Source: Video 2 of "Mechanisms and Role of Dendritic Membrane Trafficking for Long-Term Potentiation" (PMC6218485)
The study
The authors image living dissociated rat hippocampal neurons (18-21 days in culture) before, during and after a chemical LTP stimulus (cLTP: 0.2 mM glycine, no magnesium, no TTX), to ask what postsynaptic membrane fusion contributes to AMPA receptor behaviour at dendritic spines.

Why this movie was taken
It shows a dendritic segment of a neuron expressing tetanus toxin light chain (TeNT), which cleaves VAMP proteins needed for regulated membrane fusion; a companion movie shows a control neuron. Top: SEP-GluA1 (green), an AMPA receptor subunit with an extracellular pH-sensitive tag, bright at the neutral cell surface and quenched in acidic endosomes. Middle: mCherry cell fill (magenta), showing dendrite and spine shape. Bottom: merge. Asterisks mark spines chosen by the authors. A white dot at bottom right appears while the cLTP stimulus is on. Spinning-disc z-stacks, 1 image/min, printed clock 0 to 55 min. No scale bar is visible.

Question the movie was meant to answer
With regulated fusion blocked, how do the SEP-GluA1 signal and the size of spines behave over time around the stimulus?

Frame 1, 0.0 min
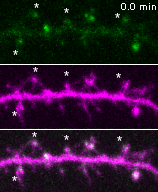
This dendrite of a mature hippocampal neuron carries spines, the small protrusions that receive most excitatory synapses, where AMPA receptors containing GluA1 convert glutamate into current. Receptors reach a synapse by exocytosis from endosomes and by diffusing along the membrane until postsynaptic scaffolds trap them; endocytosis removes them. In other work, LTP begins when NMDA receptors admit calcium, which drives actin-based spine enlargement and receptor accumulation, partly by fusion of recycling endosomes. Here TeNT should cleave sensitive VAMPs and block that fusion, so the stimulus will test what diffusion, trapping and actin remodelling can still do.

The neuron is at baseline, with no stimulus marker. The mCherry fill shows a continuous, unbeaded shaft bearing varied protrusions: a compact, large-headed spine, smaller or irregular heads including the four chosen spines, and thin, filopodium-like processes. SEP-GluA1 is concentrated in several heads and at one site against the shaft, and only faint and diffuse along the shaft, so the toxin-expressing neuron still holds surface receptors at its spines. These were probably delivered before the toxin acted or through TeNT-resistant routes. The chosen spines begin with modest receptor signal, dimmer than the brightest heads, leaving room for either gain or loss.

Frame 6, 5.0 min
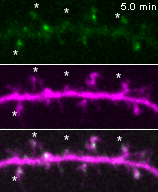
Before any stimulus, the neuron is already remodelling its protrusions, so blocking VAMP-dependent fusion has not frozen the actin machinery. From 0 to 4 min, the protrusion at the chosen spine below the shaft extends a thin process well beyond its SEP-GluA1-bearing part. This is probably filopodial growth by actin polymerisation, and the new length carries little receptor signal. By 5 min only the short base remains visible.

In that same last minute, another thin process shortens to a stub, the small chosen spine in the middle nearly disappears into the shaft, and the large-headed spine looks narrower. Such synchronous change could be a shared retraction, but a slight focus shift would look similar, so I would not call it spine loss yet.

SEP-GluA1 stays at the same main sites, including the spot against the shaft, with minor fluctuation. Surface receptors therefore remain largely retained, probably by scaffold trapping, while the protrusions around them move.

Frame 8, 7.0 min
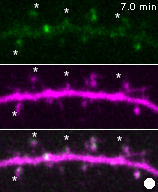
The cLTP stimulus has begun, with its marker present from 6 min. Glycine supplies the NMDA receptor co-agonist and magnesium removal unblocks the channel, so glutamate from spontaneously firing partners, most of them probably toxin-free, should now drive calcium into these spines. That calcium is not measured here.

In this first minute or two, the neuron's spines show the opposite of swelling. Most protrusions carry less mCherry fill than at 0 to 4 min, down to a little over half in the chosen spine opposite the lower one and about two thirds in the large-headed spine, while the shaft keeps its fill. The drop began at 5 min, before the marker, so glycine did not start it; a shared retraction or a focus shift away from the spines would both look like this. SEP-GluA1 across the chosen spines stays near its starting level and remains bright at the shaft-side site.

The small middle spine projects from the shaft again as a short stub with faint SEP-GluA1, so its near disappearance at 5 min was not loss. The absence of an early surge fits blocked fusion, but it is too soon to tell.

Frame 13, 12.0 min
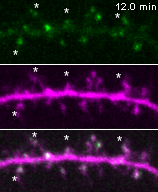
The neuron completes its short cLTP exposure: the stimulus marker is present through 10 min and gone by 11. During this time it reshapes its spines rather than swelling them uniformly. The tall protrusion between the middle and far chosen spines spreads from about 9 min, and by 12 min resolves into three heads. SEP-GluA1 is strong in one, weaker in a second and scarce in the third. These are probably neighbouring or branched spines moved apart by actin, not one synapse dividing. The compact spine on the opposite side loses its rounded outline, while small spines below the shaft become more prominent.

SEP-GluA1 becomes modestly more punctate from 10 min, including at the chosen spines below the shaft and farthest along it. Because TeNT should block regulated delivery, receptors already on the surface may be diffusing in and being trapped at synapses, though TeNT-resistant fusion or better focus could contribute. The chosen spines do not clearly enlarge together, so receptor signal and spine volume need not change in step.

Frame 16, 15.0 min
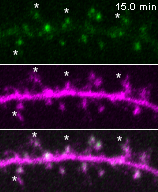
In the minutes after the stimulus, the neuron begins to add surface receptor at several spines, as spine fill recovers from the low level it had during the stimulus. By 14 to 15 min SEP-GluA1 summed over the four chosen spines is about 15 to 20% above its pre-stimulus level. The middle chosen spine had only diffuse SEP-GluA1 at 12 and 13 min, but a small punctum forms there at 14 min and is clearer at 15, while its mCherry-filled head becomes roughly a third larger than at the start. The farthest chosen spine stays tall and carries slightly more receptor than at baseline, and the chosen spine opposite the lower one regains most of its lost fill. Below the shaft, a thin process gains a compact head from 13 min and a faint receptor spot from 14. Actin reshaping followed by trapping of diffusing surface receptors could explain this order, though TeNT-resistant fusion could also contribute.

The chosen spine below the shaft gains little yet; it regrows a thin, receptor-poor extension while receptors stay near its base. The three-headed group appears as two receptor-bearing heads by 15 min; the receptor-poor head may have retracted or moved behind its neighbours. The gains are still small, close to the size of baseline fluctuation in single spines.

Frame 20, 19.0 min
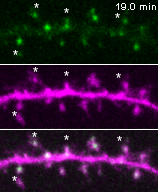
The neuron now builds up surface receptors at most of the chosen spines together, within about nine minutes of the stimulus ending. Summed over the four, SEP-GluA1 climbs from about 1.2 times its pre-stimulus level at 15 min to about 1.6 times at 18 to 19, while the shaft between spines does not brighten, so receptors are being enriched locally. SEP-GluA1 brightens stepwise in the base of the chosen spine below the shaft and gathers into a brighter, compact punctum in the chosen spine opposite, and neither head is larger than before the stimulus. At the middle chosen spine, a second receptor spot strengthens at the base from 16 to 18 min. That spine's mCherry-filled head swells to about twice its starting fill at 17 min and partly shrinks by 19, still larger than at baseline.

Trapping of laterally diffusing receptors probably explains these gains: in other work the first phase of LTP recruits mobile receptors already on the surface (PMC11817889). TeNT-resistant fusion remains possible because SEP cannot distinguish the two sources.

Elsewhere, the farthest chosen spine shortens into a compact head with only a small receptor gain, and a small unmarked spine below the shaft thins as its receptor signal fades. The receptor-poor head of the three-headed group is visible again from 17 min, so it was hidden or briefly retracted, not lost.

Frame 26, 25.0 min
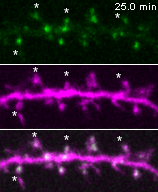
The neuron holds its receptor gain: SEP-GluA1 summed over the chosen spines stays at about 1.5 to 1.6 times its pre-stimulus level from 19 to 25 min, with the lower and middle ones carrying most of it. The middle chosen spine resolves into two SEP-GluA1 puncta, one in its head and one at its base, from 20 min. Its mCherry-filled head is fuller at 20 to 22 min, then shrinks by 25 while the head punctum persists. Receptors can therefore stay trapped, probably by scaffold, after swelling subsides. In the chosen spine opposite the lower one, the head fills out at 24 to 25 min while its raised SEP-GluA1 spreads out without changing much in total. Actin growth evidently needs no matching receptor gain.

The clearest receptor gain is in an unmarked spine below the shaft, just beyond the lower chosen spine. Its SEP-GluA1 about doubles over the interval, to some 3.5 times its starting level, and its mCherry head enlarges more than twofold over baseline, so here growth and receptor gain go together. Trapped surface receptors or TeNT-resistant fusion could supply it.

The lower chosen spine holds receptors at its base while its extension stays prominent until 24 min and then begins to thin, and a slender process lengthens from the shaft near the farthest chosen spine from about 23 min. That farthest spine is back near its starting receptor level.

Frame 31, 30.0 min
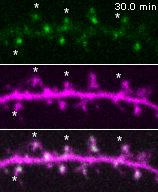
The neuron retracts or thins its thinnest processes while receptor-bearing spine heads persist, so stability follows receptor-containing synapses more than protrusion length. The extension of the lower chosen spine fades progressively from 25 min to a trace by 30, yet SEP-GluA1 stays compact and bright at its base. Actin in the filopodium-like tip is probably disassembling while scaffold holds the receptors, although thinning below detection would look the same. The slender process near the farthest chosen spine also shortens from 26 min, so its growth was transient.

At the middle chosen spine, the basal receptor punctum is still strong at 26 min, then weakens and is diffuse by 30, while the head punctum remains. Receptors probably escaped by diffusion or were internalised, which SEP cannot distinguish. With regulated fusion blocked, such losses might be harder to replace.

The farthest chosen spine's head fills out slightly with little clear receptor gain, and the chosen spine opposite the lower one is about 1.3 times as full as at the start. Twenty minutes after the stimulus, receptor signal summed over the chosen spines is still about 1.5 times its starting level, so the gain is uneven but has not yet been lost.

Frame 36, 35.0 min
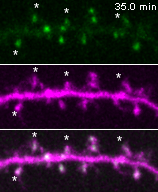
The neuron begins to lose the receptor gain that followed the stimulus. Summed over the chosen spines, SEP-GluA1 slips from about 1.5 times its starting level near 30 min to about 1.3 times by 34 to 35. The fall is clearest in the lower chosen spine, whose receptor spot dims although its mCherry-filled head is no smaller, so receptors leave without the spine shrinking. Escape by diffusion or endocytosis, without replacement by regulated fusion, could explain it.

Receptors also rearrange within spines. At the middle chosen spine, the basal SEP-GluA1 spot is distinct again from about 31 to 32 min through 35, while the head punctum becomes weaker and more diffuse in the last two minutes. Receptors may have moved within the spine's membrane to vacant scaffold sites, although TeNT-resistant fusion could also refill the base. In the chosen spine opposite the lower one, receptors draw into a compact spot by 35 min as the head narrows, with little change in their total. An unmarked spine below the shaft likewise slims yet keeps its receptors, so trapping outlasts volume loss.

The lower chosen spine's extension is faintly visible again around 31 to 34 min, far weaker than at 24. The farthest chosen spine becomes slender with its receptor signal near the starting level.

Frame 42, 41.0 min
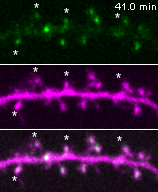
The neuron's chosen spines return close to their pre-stimulus receptor level about half an hour after the stimulus: SEP-GluA1 summed over the four is only about 1.1 times its starting value from 38 to 41 min. The chosen spine opposite the lower one falls furthest, from about 1.3 times its start at 35 min to about 0.8 times by 39 to 40, as its mCherry-filled head frays into thin strands; a small head re-forms by 41 with only faint receptor signal. Weakened scaffold trapping followed by diffusion or endocytosis could explain this, with blocked fusion slowing replacement. In other work, too, LTP decays early when postsynaptic exocytosis is blocked, within 10 to 20 min (PMC8016278).

In the middle chosen spine, the two receptor puncta merge into one elongated, weaker signal. Retention is not lost everywhere: an unmarked spine just beyond the lower chosen spine still carries more than three times its starting receptor signal. The multi-headed group blurs together at 39 to 40 min, then separates by 41 with receptors still strongest in one head, so trapping survives actin-driven movement.

The farthest chosen spine regains a rounder head with a modest receptor spot by 41, no brighter overall than at the start, and a nearby protrusion forms a compact head from about 38 min.

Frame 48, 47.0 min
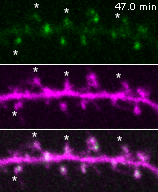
The neuron keeps receptors at its strongest synapses while the chosen spines stay near their pre-stimulus receptor level and change shape. In the multi-headed group, the heads stay distinct through 44 min, then draw together into one compact clump by 47, yet SEP-GluA1 stays strongest on the same flank, with a weaker spot toward the outer head. Actin contraction or rotation could bring the heads together, while scaffold probably keeps the receptors from mixing between them.

The lower chosen spine's receptor spot brightens briefly at 42 min and falls back by 44, so this late gain was not stabilised. Its mCherry-filled head becomes weaker and irregular by 47 min, with a receptor spot about as strong as at the start. The middle chosen spine grows taller and tapered from 46 min with only diffuse SEP-GluA1, so this extension brings no clear receptor gain. The chosen spine opposite the lower one keeps its re-formed head, still with little receptor, so regrowth has not restored its surface pool; blocked fusion could limit refilling.

The farthest chosen spine loses head volume and receptor signal by 47 min, so its gain at 41 was transient.

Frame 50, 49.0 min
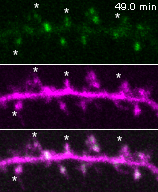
The neuron again lets spine volume and receptor content move in opposite directions. The lower chosen spine refills into a compact mCherry head by 48 to 49 min, so its weakening at 47 was transient, yet its SEP-GluA1 spot dims. The farthest chosen spine also regains volume with only faint receptor signal. Actin can probably rebuild both heads, while trapped receptors disperse or are internalised, or are simply not replenished with regulated fusion blocked.

The multi-headed group, drawn together at 47 min, extends and separates by 49 into an outer and an inner head, each with a receptor spot. The outer spot is now nearer the inner one in strength.

The chosen spine opposite the lower one frays again and stays receptor-poor, so its re-formed head was not stabilised. The middle chosen spine becomes slender without a clear receptor change.

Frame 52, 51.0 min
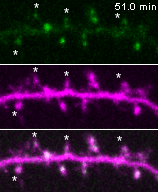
The neuron still lets receptors regroup within individual synapses 40 minutes after the stimulus ended, without a general gain. In the chosen spine opposite the lower one, the frayed processes give way to a slender head, and a small SEP-GluA1 spot is visible there by 51 min. The spine's total receptor signal stays at about three quarters of its starting level, so the remaining receptors are probably clustering on scaffold rather than being replaced.

The farthest chosen spine also shows a faint compact spot as its head narrows slightly, whereas the lower one keeps its refilled head with dim, diffuse receptor. The middle chosen spine's receptor signal weakens as it stays slender.

An unmarked spine below the shaft resolves into two receptor spots, one near the shaft and one at its tip, probably separate trapping sites. In the multi-headed group, the outer head's mCherry fill strengthens without a matching SEP-GluA1 gain, so volume and receptor content remain uncoupled. These one- to two-minute changes may not last.

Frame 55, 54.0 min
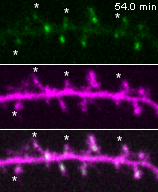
The neuron ends this stretch with the post-stimulus receptor gain gone from its chosen spines, while stronger unmarked sites persist as their spines are reshaped. The clearest case is an unmarked spine below the shaft, between the lower and middle chosen spines, whose mCherry-filled head slims into a slender process by 54 min while its SEP-GluA1 stays bright and compact. Scaffold probably holds those receptors as actin-supported volume falls.

Its unmarked neighbour no longer shows two receptor spots after 51 min; signal gathers toward the tip as the spine broadens irregularly, so the shaft-side spot was not a stable trapping site. In the multi-headed group, the inner head again holds the strongest receptor spot by 54 min, so the near-equal balance at 49 was temporary.

Among the chosen spines, the farthest keeps a small receptor spot on a slender head. The one opposite the lower spine frays, rounds up and stretches again within three minutes, with only faint receptor. The lower one remains receptor-poor, perhaps because blocked fusion limits replenishment.

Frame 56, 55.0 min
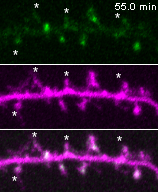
The neuron ends the recording, 45 minutes after the stimulus, with its chosen spines at or below their starting receptor level, so their shared gain was temporary. SEP-GluA1 over the last five minutes is about 0.75 to 0.85 of its starting value in the lower, opposite and farthest chosen spines and about the same as at the start in the middle one. The signal is not simply bleached away: it stays strong beside the shaft, in the inner head of the multi-headed group and in the large-headed spine, and two unmarked spines below the shaft keep about 3.5 and 1.6 times their initial receptor. Surface retention, probably by scaffold, therefore persists at some synapses.

Weaker sites keep fluctuating. The chosen spine opposite the lower one frays again and its small receptor spot becomes diffuse, while the farthest chosen spine's spot fades. The lower chosen spine has a slightly clearer receptor spot although its mCherry head is no larger, and a faint thin extension reappears beneath it. The middle one stays slender with diffuse receptor.

Blocked regulated fusion fits a gain that starts but is not kept, while actin remodelling and local trapping continue. One dendrite cannot establish the cause.

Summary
This hippocampal dendrite receives excitation at spines, where scaffolds trap surface AMPA receptors and actin sets spine shape. TeNT should block VAMP-dependent receptor delivery, leaving diffusion, trapping, endocytosis and any TeNT-resistant fusion. At baseline (0 to 5 min) several spines and a shaft-side site already held SEP-GluA1, and thin processes were extending and retracting. During cLTP (marker 6 to 10 min) the neuron showed no swelling or receptor surge; spine fill was lower than at the start, a drop that began at 5 min and could be focus. Receptors then accumulated at the chosen spines: summed SEP-GluA1 was about 1.2 times its starting level at 14 to 15 min, reached about 1.6 times at 18 to 25 min, and was still about 1.5 times at 30. The lower and middle spines gained most, the one opposite the lower less, and the farthest only briefly. The gain drained away from about 31 min, to about 1.1 times by 40 and slightly below the start by 55. Head volumes rose and fell individually, with brief swelling of the middle spine at 17 min. Two unmarked spines below the shaft gained receptor and kept it.

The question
With regulated fusion presumably blocked, the chosen spines still accumulate SEP-GluA1 after the stimulus, but do not keep it, and their size shows no shared, lasting growth. Compare 3, 20, 35 and 55 min. In the companion control dendrite, measured the same way, the three chosen spines enlarge from about 7 min, their summed SEP-GluA1 reaches about 1.5 times its start by 10 min and 1.9 times by 17, and it is still about 1.8 times at 55 min; their mCherry fill rises to about 1.6 times and settles near 1.3. So the toxin-expressing dendrite differs in a later receptor gain, no early growth, and loss of the gain. This fits early capture of receptors already on the surface (known from other work, PMC11817889) and a need for VAMP-dependent fusion to keep them; LTP elsewhere also decays early when exocytosis is blocked (PMC8016278). The cause stays open: there is one dendrite per condition, the authors chose the spines, and calcium and TeNT activity were not measured.

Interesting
1. Two unmarked spines below the shaft, between the lower and middle chosen spines and just beyond, gained SEP-GluA1 by 15 to 30 min and kept about 3.5 and 1.6 times their initial signal at 55. Both also grew, so the block on lasting gains is not absolute. This could mean trapping of diffusing receptors or TeNT-resistant fusion. I am fairly sure of the gain, unsure of its source or link to cLTP. Test: crosslink surface receptors, or bleach the dendrite's surface SEP and image new fusion events.

2. Receptor content and head volume often changed separately. The lower chosen spine gained about 60% in SEP-GluA1 at 18 to 25 min with no increase in fill, then lost it while its head was slightly larger. Scaffold may hold receptors independently of actin-supported volume. Moderately sure, since focus affects small heads. Test: image PSD-95 with the fill, with and without latrunculin.

3. SEP-GluA1 beside the shaft stayed bright from 0 to 55 min, which also argues that the loss at the chosen spines is not bleaching. It could be a shaft synapse, a short spine seen end-on, or an extrasynaptic cluster. Sure of its persistence, unsure of its identity. Test: stain for PSD-95 and presynaptic bassoon at super-resolution.

